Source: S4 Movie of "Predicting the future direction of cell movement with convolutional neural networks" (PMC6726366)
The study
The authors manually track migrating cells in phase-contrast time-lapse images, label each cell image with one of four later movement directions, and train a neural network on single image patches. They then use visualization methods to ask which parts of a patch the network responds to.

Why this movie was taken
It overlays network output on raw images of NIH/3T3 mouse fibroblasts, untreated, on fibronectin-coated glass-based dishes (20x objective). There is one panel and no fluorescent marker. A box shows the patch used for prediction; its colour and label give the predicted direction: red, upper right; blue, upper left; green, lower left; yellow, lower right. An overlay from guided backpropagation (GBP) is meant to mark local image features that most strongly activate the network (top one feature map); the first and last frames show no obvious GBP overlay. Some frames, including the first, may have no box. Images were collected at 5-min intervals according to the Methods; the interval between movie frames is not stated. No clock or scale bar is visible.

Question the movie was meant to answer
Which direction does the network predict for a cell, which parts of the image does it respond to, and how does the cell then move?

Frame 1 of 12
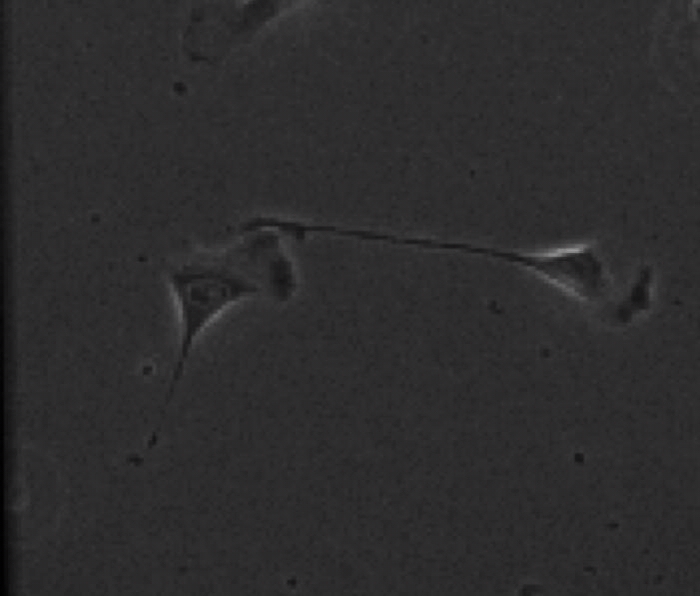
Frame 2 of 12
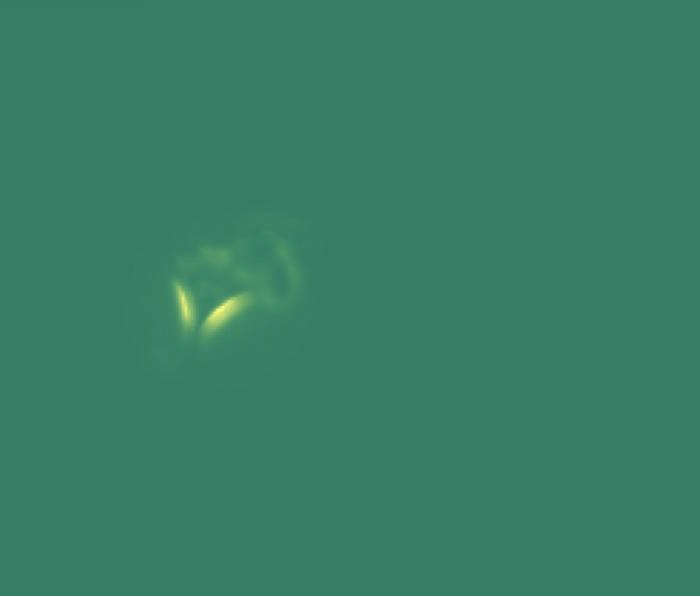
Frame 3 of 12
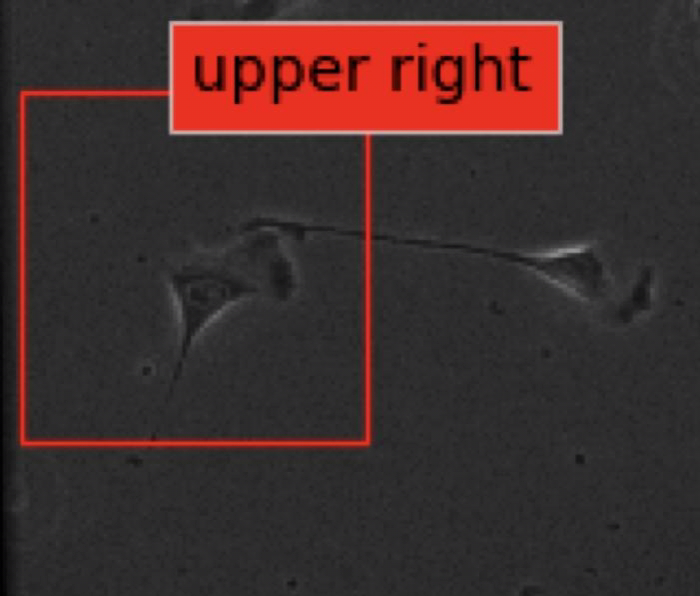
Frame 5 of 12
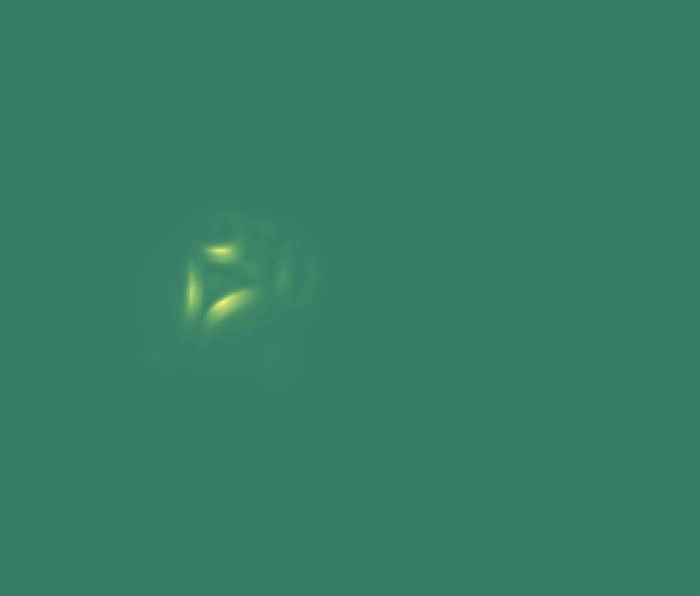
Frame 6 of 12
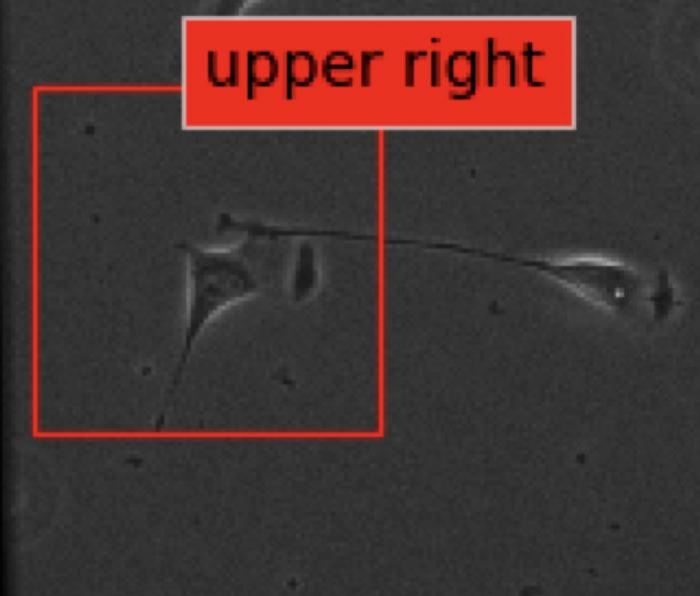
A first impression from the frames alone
The end of the neighbour's process moves rearward over the triangular cell while both cell bodies move forward. Seen: between the first two moments the process tip shifts toward the triangular cell's rear by more than that cell's nucleus moves forward, while the neighbour's body advances the other way. A thickening on the process, beside the lamella in frame 1, seems to shift rearward by a similar amount, as if the end segment moved as a unit. The tapered tip becomes a knob. My earlier notes record the tip extending further back at later moments. Known: beads and ligands coupled to actin are carried rearward on fibroblast lamellae by retrograde flow. Inference: the neighbour's process end may be stuck to the triangular cell's dorsal surface and carried rearward by that flow. Active growth of the process, or merging with a protrusion of the triangular cell, could look the same.

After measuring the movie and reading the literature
Neighbour cell's tail tip lengthens past another cell
In one pair of fibroblasts, the thin tail of one cell lengthened backward past its neighbour while both cell bodies moved forward; the cause is untested, and growth of the tail's own tip fits somewhat better than dragging by the neighbour.

The decisive tests of cause (labelled membranes, actin-flow imaging, inhibitors) cannot be run here, and tracking texture along the process was inconclusive. What follows is one process, one cell pair, four raw time points.

A triangular NIH/3T3 fibroblast moves up and right. A spindle-shaped neighbour migrates right, trailing a long process whose end meets the triangular cell's upper lamella.

Seen: after alignment on static debris, the process tip moves left in all three intervals, by about 26, 17 and 11 pixels. The triangular nucleus first moves 13 pixels forward and the neighbour's body moves right. Registration shifts near the tip are at most 3 pixels, so the lengthening is real. Its first step is less certain: a dot beyond the faint frame 1 end may be the true tip, cutting that step to about 8 pixels.

Motion 'as a unit' holds in one of three intervals at most. The frame 1 thickening has one good match 26 pixels back but is much weaker there, and later thickenings are not further back.

Rearward carriage by actin flow is not supported. S3 Fig shows the same field earlier: the process is not yet touching and already ends in a lobed knob. After frame 1 the tip lies outside the triangular cell's visible edge, about 50 pixels past it by frame 10. The kink at the cell's edge stays put while the segment beyond it lengthens. An unseen thin lamella cannot be excluded; my test for one failed.

Several results go against growth. The tip had barely moved before contact, its end is tapered in frame 1, the shaft bends about 12 pixels toward the triangular cell, and the triangular cell's own contact-free tail retracts instead. In S1, one tail met by another cell's lamella keeps its bead in place in frames 16-19, but the two then merge and a small rearward shift cannot be excluded.

I put outgrowth of the neighbour's own tail tip at about 55% and carriage at about 20%; both are inference. Bead transport on 3T3 cells would fit in speed, but so would protrusion.

The source passages and figures I read do not discuss it. Nearest opened papers are bead transport by flow and coupled flows in collisions. What remains is one unlabelled example of low interest.

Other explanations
1. Rearward carriage by the triangular cell's dorsal actin flow (first reader), about 20%. For: tip and knot share one step of about 26 px; local shaft bend toward the cell; onset near contact; in S1 a small rearward bead shift at merging cannot be excluded. Speed is in range if frames are 5 min apart (unstated): beads on Swiss 3T3 lamellipodia move 46.6 +/- 23.3 nm/s, about 2.8 um/min, but protrusion overlaps, so speed does not discriminate. Against: the tip advances beyond the visible cell edge; the knot does not keep moving back; a thin process pushed from behind would be expected to buckle (inference); the S1 bead stayed put in frames 16-19.

2. The end segment is a ruffle or protrusion of the triangular cell merged with the process, about 10%. For: inseparable in frame 1. Against: a separate knobbed process end is seen before contact, and a continuous dark line joins knob and shaft in frames 4-10.

3. Large first step caused by a faint, missed tip in frame 1: possible for that step (dot at x about 228), but it cannot explain steps 2 and 3.

4. Stage drift, duplicate frames or scaling: rejected.

About 15% is left for mixtures or causes not considered.

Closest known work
Nearest, PMC5299216 (opened, passages): poly-lysine beads on Swiss 3T3 lamellipodia are carried rearward at the speed of actin flow. Same: proposed mechanism and similar cell type. Differs: bead instead of a cell process; flow measured.

PMC4398973 (opened, passages): colliding Drosophila hemocytes couple actin networks through an inter-cellular clutch. Same: mechanical coupling across a contact. Differs: lamella-to-lamella, labelled actin; the passages read do not describe dragging of a neighbour's tail.

PMC5161303 (abstract only): colliding cells may reverse, stick or walk past. Differs: model on tracks, no tail tip.

PMC10881163 (abstract only): fibroblasts have abrupt tail retractions. Differs: retraction, not lengthening.

Left as new: one unlabelled example of a tail tip lengthening past a neighbour. No retrieved title or abstract described a neighbour's tail carried back on another fibroblast, but the search was short.

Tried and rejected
Profile correlation along the process: inconsistent lags, no material motion recovered. Grey-level test for an unseen lamella: confounded by halo. S1 bead tracking: usable only in frames 16-19; box lines and labels mask it earlier, merging ends it from frame 20, so my earlier statement that the bead is not carried back is narrowed to those frames. Frame interval from Fig 2: copy too coarse. Drift and duplicated frames as the cause: rejected. Physical speed: not given; neither frame interval nor pixel size is secure (scale bars in Fig 2 and S3 Fig imply somewhat different pixel sizes).

